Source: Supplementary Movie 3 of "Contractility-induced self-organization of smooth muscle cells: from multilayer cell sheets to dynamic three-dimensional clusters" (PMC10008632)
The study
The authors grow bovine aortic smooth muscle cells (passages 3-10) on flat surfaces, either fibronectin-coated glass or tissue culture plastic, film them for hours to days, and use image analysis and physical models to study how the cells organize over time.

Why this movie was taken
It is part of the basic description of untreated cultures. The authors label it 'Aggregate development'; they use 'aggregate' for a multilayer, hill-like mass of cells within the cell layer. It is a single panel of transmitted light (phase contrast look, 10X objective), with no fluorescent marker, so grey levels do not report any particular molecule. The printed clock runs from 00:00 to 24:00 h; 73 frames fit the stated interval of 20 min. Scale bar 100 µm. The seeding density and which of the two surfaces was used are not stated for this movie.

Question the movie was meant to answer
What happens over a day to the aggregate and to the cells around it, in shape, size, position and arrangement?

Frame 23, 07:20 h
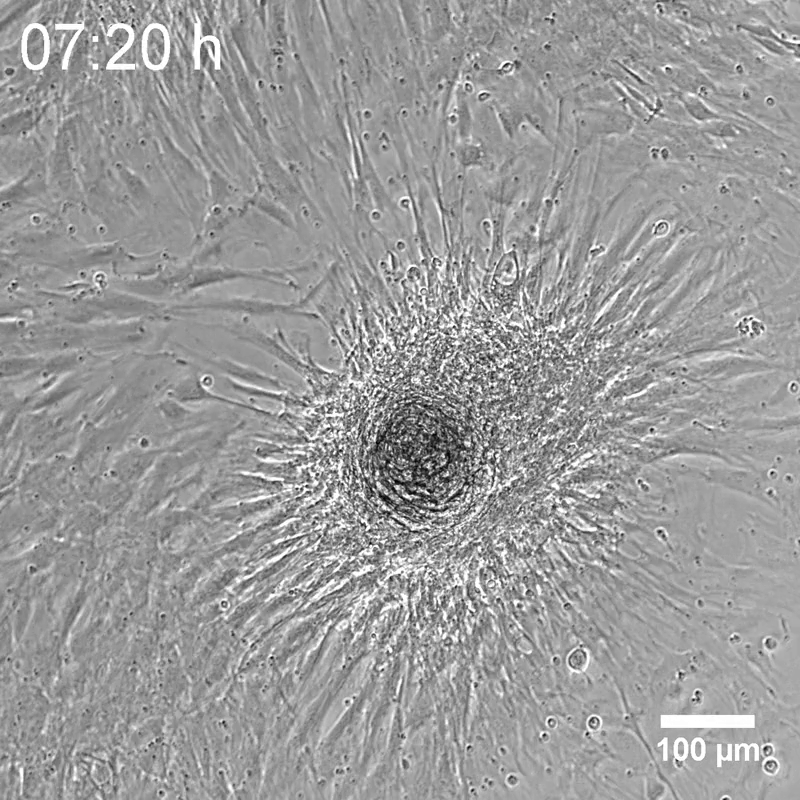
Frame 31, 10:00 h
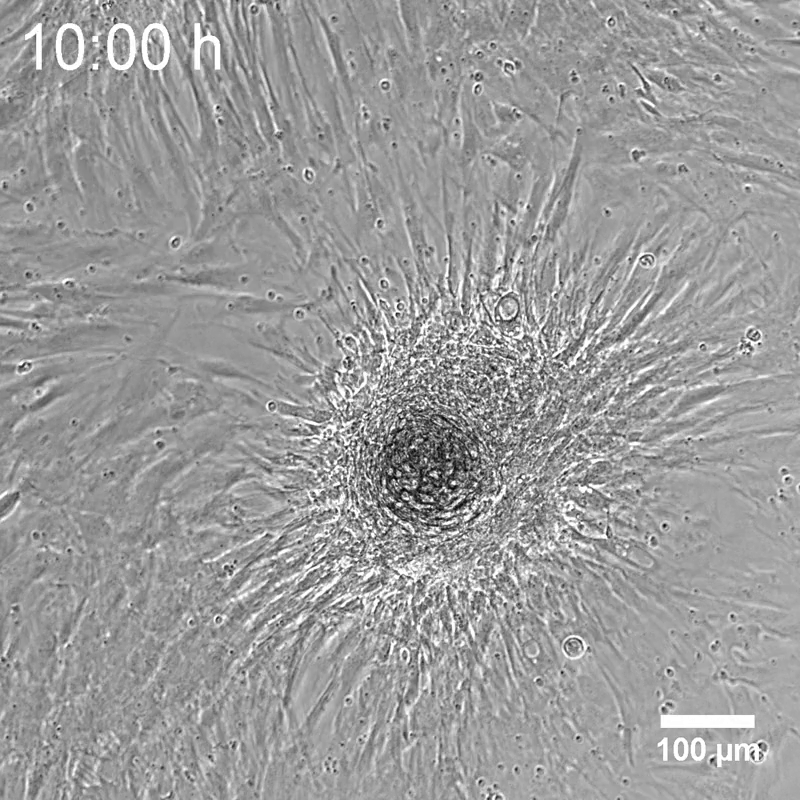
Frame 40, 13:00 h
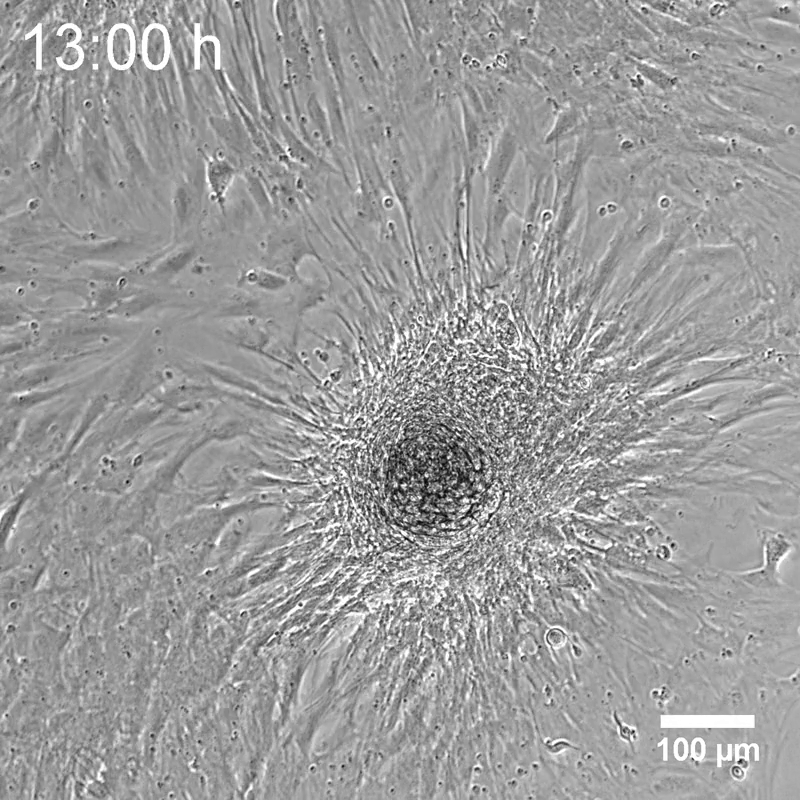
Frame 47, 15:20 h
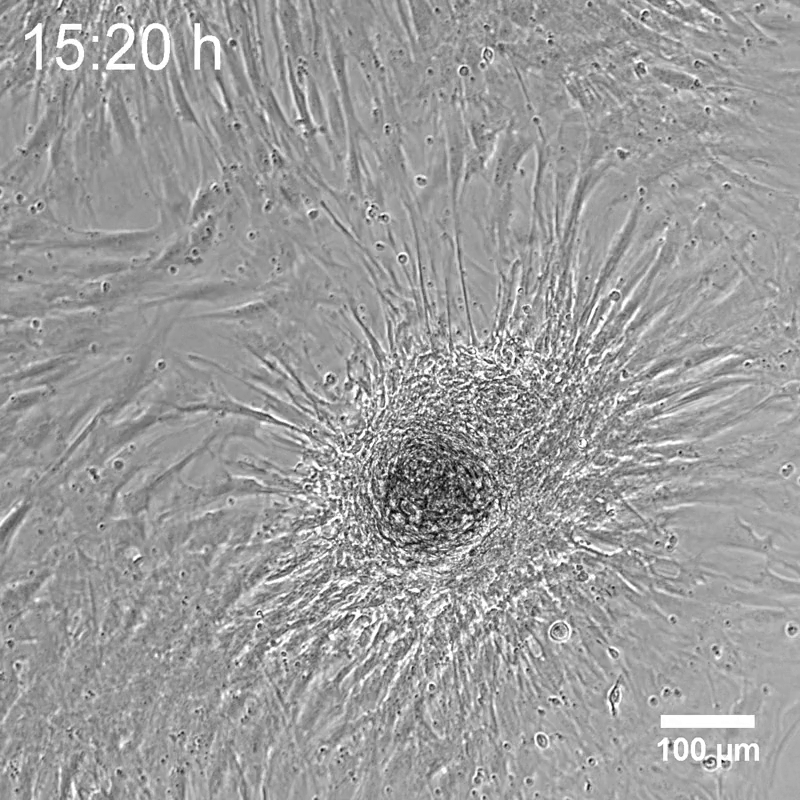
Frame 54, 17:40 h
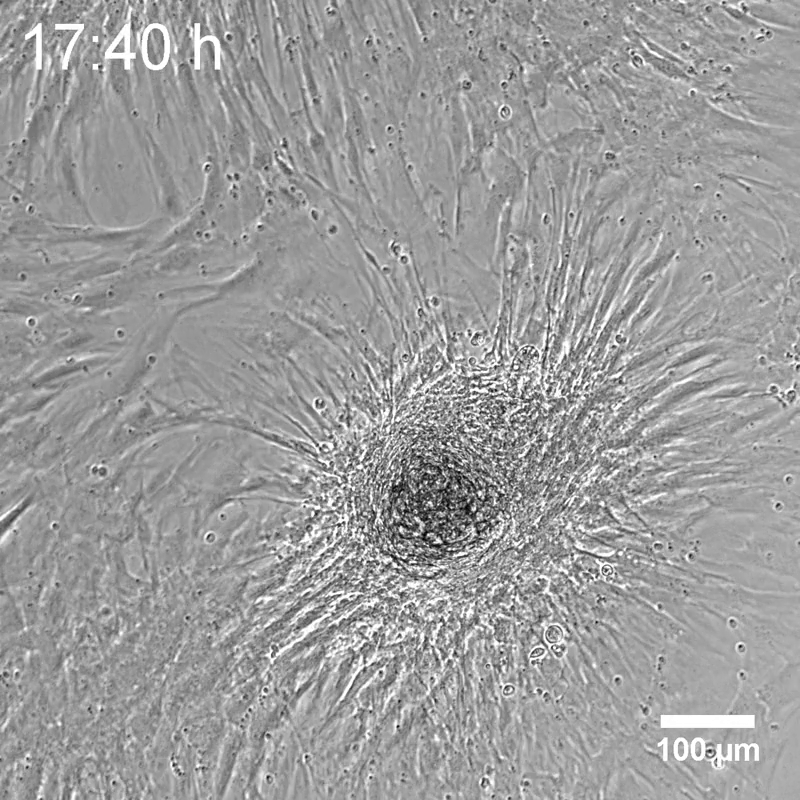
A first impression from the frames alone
A round cell in the skirt drifts toward the hill, then reverses and moves ahead of it. Frames: a round cell of about 25 µm can be followed from about 07:20 to the end. It drifts about 30 µm toward the hill until roughly 15:40, then reverses and moves about 40 µm away in the hill's direction of travel. The reversal falls near the time when travel speeds up and the shoulder fringe gives way. Inference: if the cell rides passively on the skirt, the skirt may switch from being drawn in to being pushed or carried forward by the mass. That would separate a pull from the front from a later shove or whole-skirt translation. If it floats loosely on top, its path says less.

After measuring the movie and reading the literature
A round cell reverses ahead of a mound
One rounded cell ahead of a moving muscle-cell mound drifted toward it and then turned and moved ahead of it; the tissue around it also came to move outward, but the two did not match well before the turn, so the cause stays open.

The observation holds for 1 cell in 1 movie. A flat cell in the skirt rounds up at 07:00-07:20, moves about 29 µm toward the mound in y, turns at 15:40 and then moves about 41 µm in the mound's direction. Stage motion is far too small to explain it, and its own step statistics seldom give such a turn.

Whether it reports the skirt is less sure, and the direct test is mixed. In the texture around it, with the cell masked, the y direction agrees with the cell in only 1 of 3 blocks before the turn and in 3 of 3 after; speeds agree poorly. Before the turn the cell kept moving inward while its surroundings were already moving outward. After it, cell and mound keep a nearly fixed spacing. So the later leg looks like carriage with the apron; the earlier leg may be partly the cell's own motion or a tether.

The skirt itself does not behave as one body. In the cell's sector, tissue at 100-160 px from the core moves outward in 8 of 8 time blocks. Farther out it is slow or inward, and at the cell's latitude it becomes outward between about frames 36 and 60. In the south sector the outer skirt turns outward broadly in frames 43-50, near the mound's speed-up at 13:40, but falls back in frames 50-58. The patch beyond the cell never turns lastingly. An advancing outward zone explains most of this, yet its boundary was found in only 5 of 8 blocks, and in frames 33-43 the cell lay inside it while still moving inward. I therefore put this account at 45%, with a loosely attached cell at 35% and the reader's timed switch at 15%.

In other movies only tissue was tested. Outward flow near and inward flow farther in front occurs in 4 of 4 blocks of Movie 6 and 2 of 4 of Movie 5, with some mixed or weak signs. These are clusters, not early aggregates. Pull against push is untested; traction measurements would be needed.

The source paper attributes aggregate movement to unequal pulling and maps speed around what appears to be this aggregate in Fig. S3. Figs 2-6 and S4-S9 were not opened, so absence is claimed only for what I read. Nearest opened relative elsewhere: rounded cells in retrograde flow of confined aggregates. What remains new is small: one cell's turn and the direction of flow in front.

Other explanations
1. Loosely attached rounded cell moving on its own or on a tether, about 35%. For: poor match with the annulus before the turn and in size throughout; spindle cells come close to it at frames 49-54. Against: bootstrap 0.1-0.8%, steady spacing to the core afterwards.
2. Temporal switch of the outer leading skirt, as the reader proposed, about 15%. For: south sector goes from inward at all 11 radii of 150-300 px (frames 12-23) to outward at 13 of 14 measured radii up to 285 px (frames 43-50); rows at x450 turn at frames 36-48. Against: the south sector is inward or near zero again beyond 135 px in frames 50-58; the cell's own sector shows no reversal at r 100-160; the timing precedes the cell's turn by up to 4 h.
3. Floating with culture fluid, about 4%: linked particles nearby already move +0.94 px/frame in frames 37-49 while the cell moves inward; the detector may include skirt texture.
4. Drift or tracking error, about 1%.

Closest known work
PMC11285874 (passages opened) is nearest outside the source: in aggregates confined to micropatterns, retracted cells round up and move inward while others move outward along the surface. Same: rounded peripheral cell going inward, opposing flows around an aggregate. Differs: static confined aggregate, flows separated in height, no later outward turn.
PMC10008632 (source, passages and Fig. S3 opened): aggregate moves by unequal pulling. Differs: front flow direction and the cell not described.
PMC8786814 (passages opened): theory of moving monolayers with separate edge and centre motion; free edges, stiffness gradient.
PMC10019763: title and opening only.
What is left as new: one cell's turn, and the front flow direction around one aggregate with partial support in two cluster movies.

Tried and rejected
A check: dense correlation field, no result. A boundary at constant distance from the core: not secure (5 of 8 blocks; bootstrap medians 198-260 px). An earlier statement that the inner skirt never reversed holds only for r 100-160 px in the cell's sector; the south sector, and the southwest at 90-135 px in frames 23-33, reverse. Particle linking scatters by about 3 px/frame. The pale oval gap, read by eye in a check, moved from y about 662 to 646 by frame 20, then stayed at 650-658: a smaller in-and-out motion than the cell's. Known-shift test returned -0.68, 1.14 px for -0.6, 1.3; values in a check tissue tables are in 0.5 px steps.

